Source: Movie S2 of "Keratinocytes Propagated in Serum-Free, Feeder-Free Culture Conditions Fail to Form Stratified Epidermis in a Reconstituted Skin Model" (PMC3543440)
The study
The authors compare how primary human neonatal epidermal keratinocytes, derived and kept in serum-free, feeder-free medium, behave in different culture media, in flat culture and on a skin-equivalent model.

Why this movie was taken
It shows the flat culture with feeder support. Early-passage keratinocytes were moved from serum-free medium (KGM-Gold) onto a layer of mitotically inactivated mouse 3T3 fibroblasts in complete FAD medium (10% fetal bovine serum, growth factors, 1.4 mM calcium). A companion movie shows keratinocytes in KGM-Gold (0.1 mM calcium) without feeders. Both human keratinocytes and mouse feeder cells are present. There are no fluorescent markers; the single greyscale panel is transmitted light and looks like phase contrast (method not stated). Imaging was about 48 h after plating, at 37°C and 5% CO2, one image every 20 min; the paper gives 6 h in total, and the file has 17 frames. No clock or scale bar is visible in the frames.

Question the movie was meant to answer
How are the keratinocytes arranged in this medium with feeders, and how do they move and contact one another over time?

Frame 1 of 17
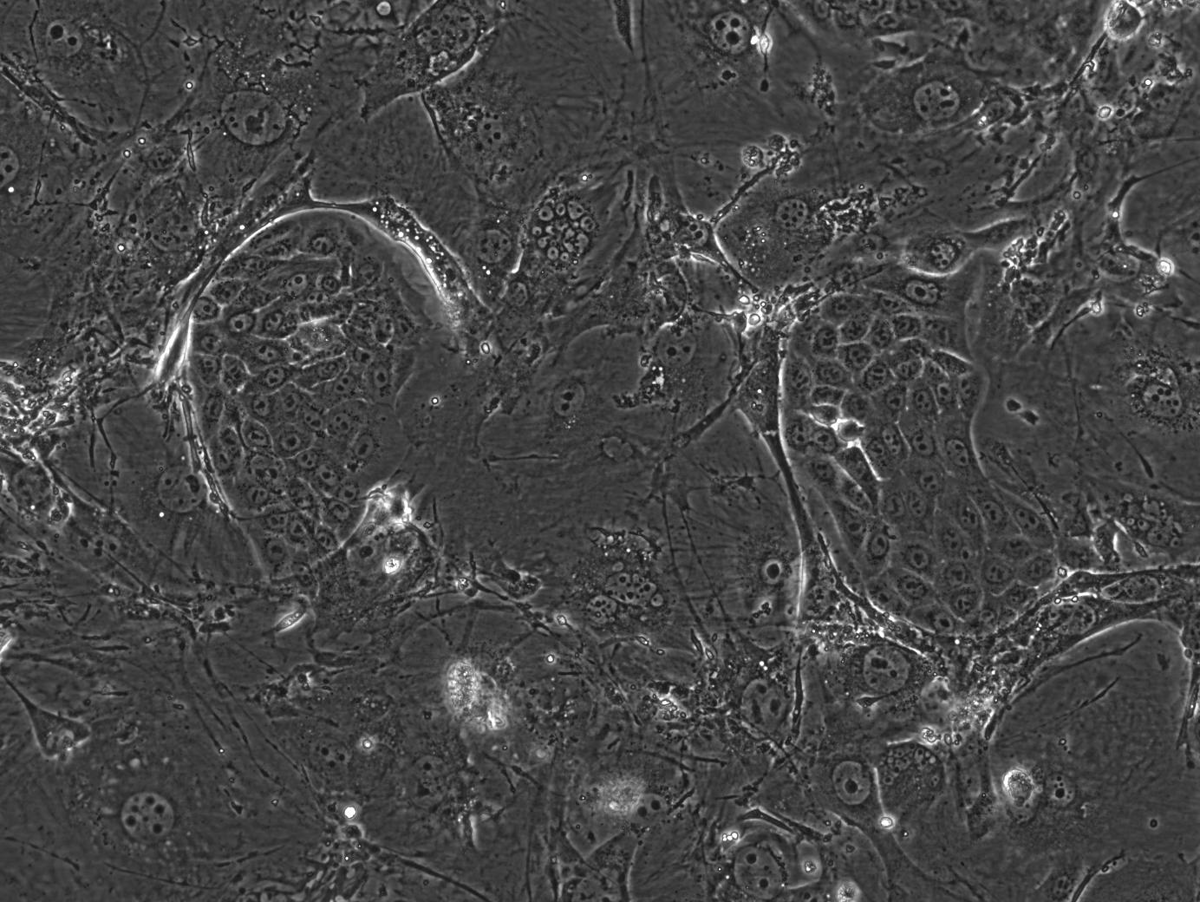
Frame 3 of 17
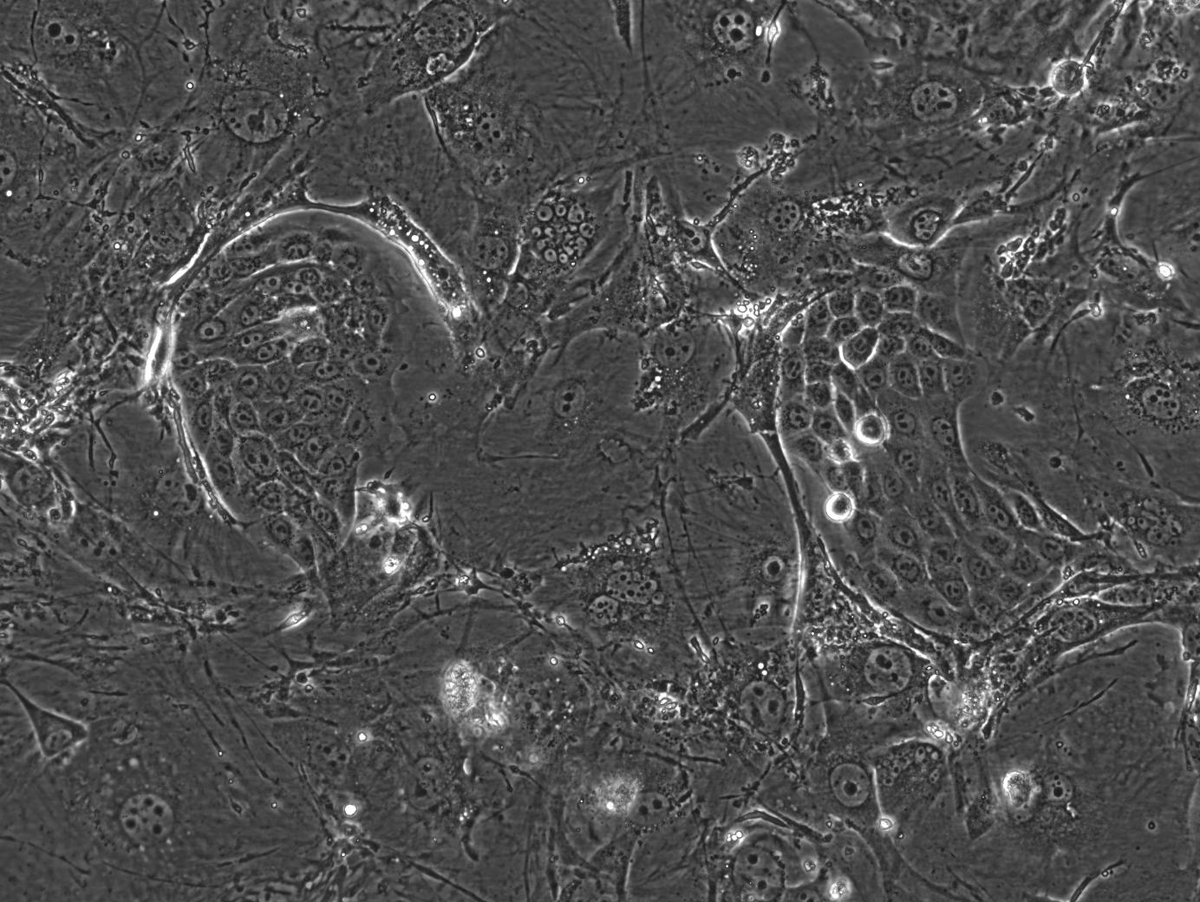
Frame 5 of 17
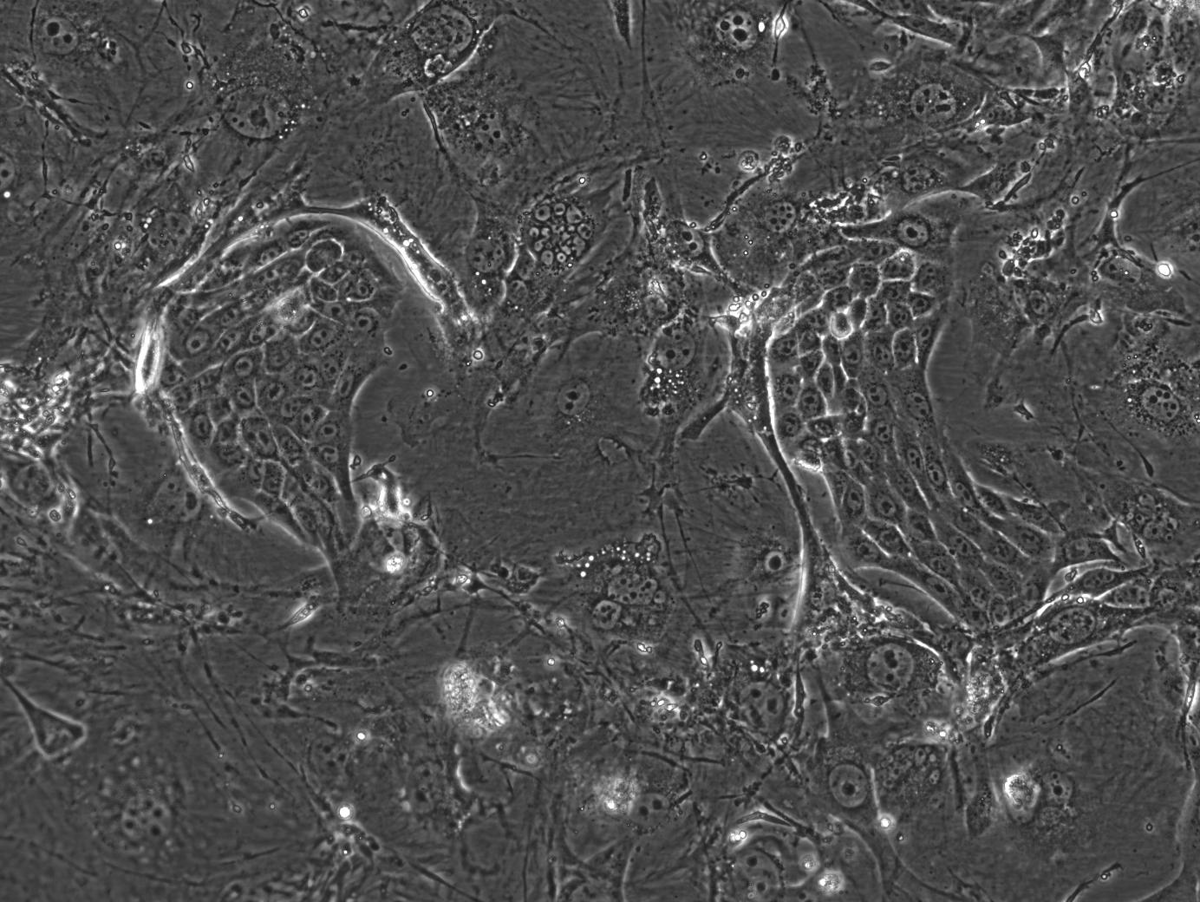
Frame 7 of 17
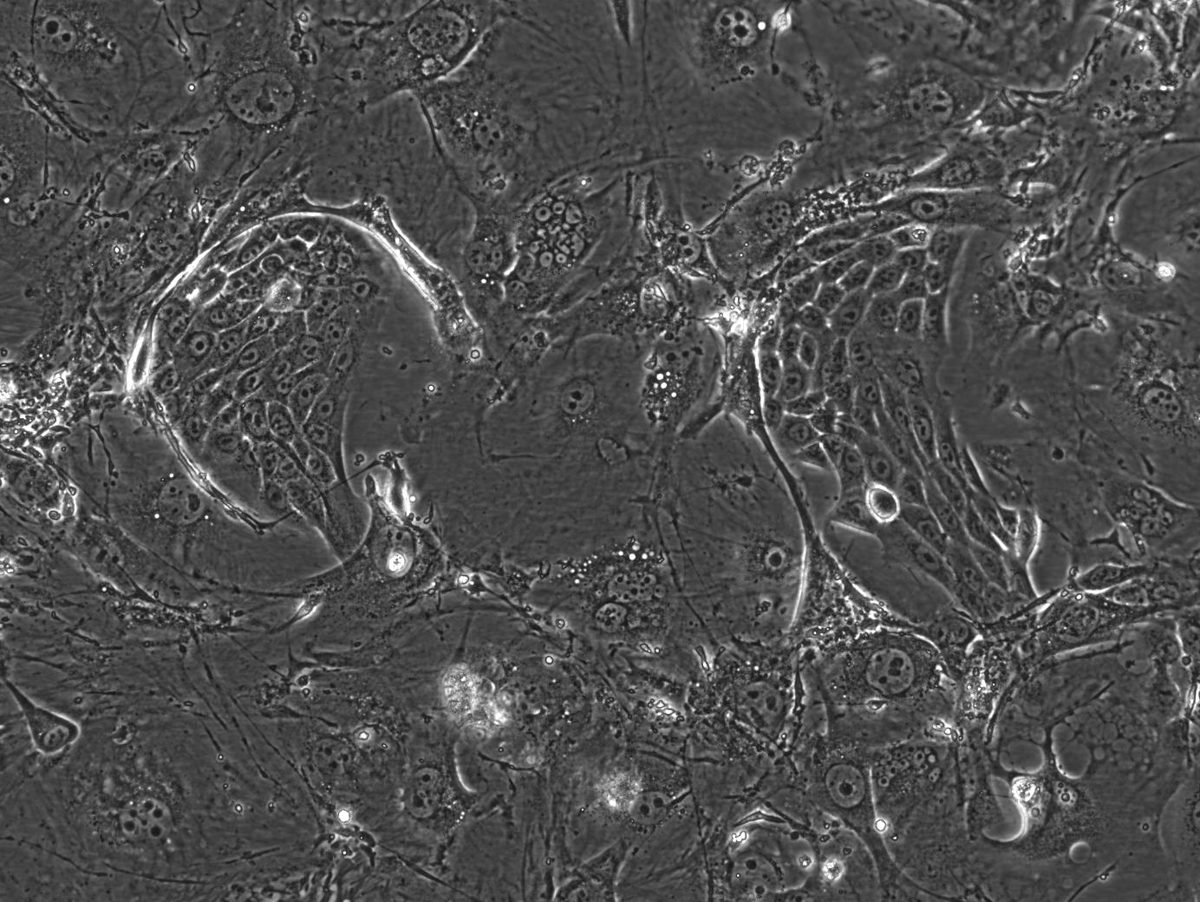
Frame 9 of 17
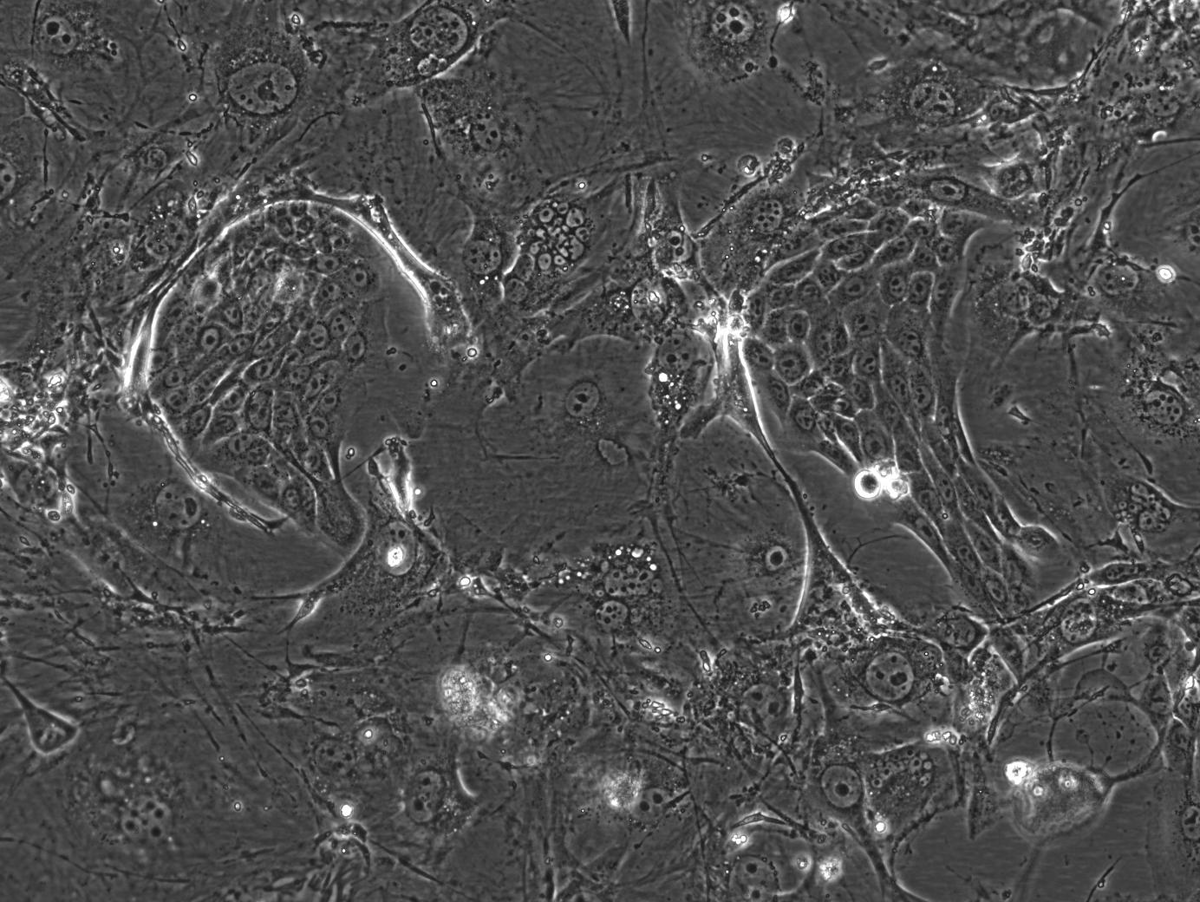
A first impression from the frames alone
The sheet pushes into the feeder-occupied border and does not spread into the clear area beside it. Seen: over 320 min the colony moves toward its upper end, where feeders lie. The broad, clear-looking area along its other free edge stays unoccupied, and that edge becomes smooth and concave without a broad lamella. Established: cohesive epithelia usually spread into accessible free substrate, and fibroblast matrix and soluble factors can guide keratinocytes. Inference: the clear area may be non-permissive (a very thin feeder, or substrate without suitable matrix), or the dense feeders may attract or pull the sheet. This goes beyond feeders passively confining the colony, because the colony heads for the barrier.

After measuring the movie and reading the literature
Skin-cell colony travels as feeder cells yield
One colony of human skin cells moved as a block while the mouse feeder cells in front of it gave way, but the 'clear' area it did not enter holds a large, flat feeder-like cell, so the movie does not show a preference for feeders over free space.

Three deciding tests cannot be run on this movie: a stain for what covers the clear strip, many colonies to test direction against feeders, and a force measurement to separate pushing from pulling. The claim kept is therefore descriptive and rests on one strongly moving colony of two.

That colony really travels. With drift at most about 2 px, its cells flow upward at roughly 7 to 15 px per frame in the upper half while background areas barely move. Its outlined area is nearly unchanged and its centroid rises about 115 px. It translates rather than spreads, and its trailing lower-left edge leaves a feeder-lined rim. The left colony shifts the same way but mostly in its lower part.

Feeders give way at the front: 3 of 3 structures followed there moved outward, while ten of 11 elsewhere moved about 4-26 px; one lower-left rim point moved 39 px inward. It is not shown that the colony pushes them. The leading feeder moves from the first interval, sometimes faster than the keratinocyte behind it, and the gap between their nuclei grows slightly, from 44 to 47 px with a peak of 54. Active retreat or pulling remains possible. In favour of pushing, flow fades to zero a short distance ahead.

The clear area is not demonstrably free. A very large flat cell with a many-nucleoli nucleus sits in it throughout, with granules and other feeder bodies. The strip touching the colony is smooth, close to newly vacated ground, which favours bare substrate; but a clear area with a feeder nucleus is equally smooth, so the measure cannot decide. The edge there draws back about 35 px, then largely returns, and its upper part moves outward again, so it is not inert.

Nor does direction show preference. The clear-facing part is 14% of the outline, 28% generously, so most directions lead to feeders. The attraction inference is unsupported, though not excluded. Movie S1 has neither feeders nor cohesive sheets and cannot test it.

The source paper already reports clusters moving as a connected group and plots tracks that mostly run one way; its fixed actin panel does not settle the clear area. Keratinocyte colonies pushing fibroblasts aside is described in PMC2329887, and a sharp HaCaT-3T3 border in PMC6589087. What remains is one colony whose border yields at one side and holds at another: an ordinary mixture of known behaviours, with its cause untested.

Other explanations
1. Attraction to dense feeders: about 5%. For: it moves into a feeder-rich rim. Against: it leaves another feeder-lined rim; 1 strongly moving colony. 2. Feeders retreating actively or pulling the sheet: about 20% as a contributor, raised after the new test. For: the leading feeder and the upper-left nucleus move from the start and the leading gap opens; the cable is visibly taut and has retracted by frame 17. Against: feeders farther ahead are still; the cable node moves left and down, not up. 3. Strip beside the edge is bare but non-permissive: about 20%. For: it is smooth (5.0 against 4.2). Against: adjacent spread cell; not resolvable. 4. Contraction after loss of the lower anchor: about 15% as a contributor. For: pointed, concave trailing edge and elongated cells; the lower-left rim moves inward. Against: strong motion from the first interval and constant area. 5. Drift, flow or tilt: under 2%; most background landmarks stay put. Contributors can coexist, so these do not sum to 100%.

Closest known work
PMC2329887 (opened, keyword passages), the nearest: colonies surrounded by fibroblasts 'push the HDF away' in time-lapse, and keratinocyte colonies 'push aside and finally eliminate' growth-arrested fibroblasts. Same: feeders yield at the colony rim. Differs: human dermal fibroblasts in the time-lapse; no translating colony. What is left as new: only that one colony translated at constant area while the border yielded on one side and held on another, which is descriptive. 
PMC6589087 (opened, passages): HaCaT and NIH3T3 fronts stop and form a sharp border. Same: smooth border as on the right. Differs: here another part yields. 
PMC6904747 (opened, passages): optical-flow measurement of keratinocyte colony motion on 3T3-J2 feeders. Differs: speed, not direction relative to feeders. 
PMC3401236 (opened, passages): direct fibroblast contact enhances keratinocyte migration. Differs: no directional choice.

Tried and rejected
My first argument that feeders ahead move only late: withdrawn, because the leading feeder moves from the first interval. Texture as a test for bare plastic: rejected, nucleated feeder area 4.4 against vacated 4.2. Automatic tracks of the granular clump and the two front nuclei: rejected for low correlation. S1 as a spreading control: different medium, no feeders. Absolute speed: the scale (about 1.2 um/px by eye from the Fig 1B bar) is too uncertain.

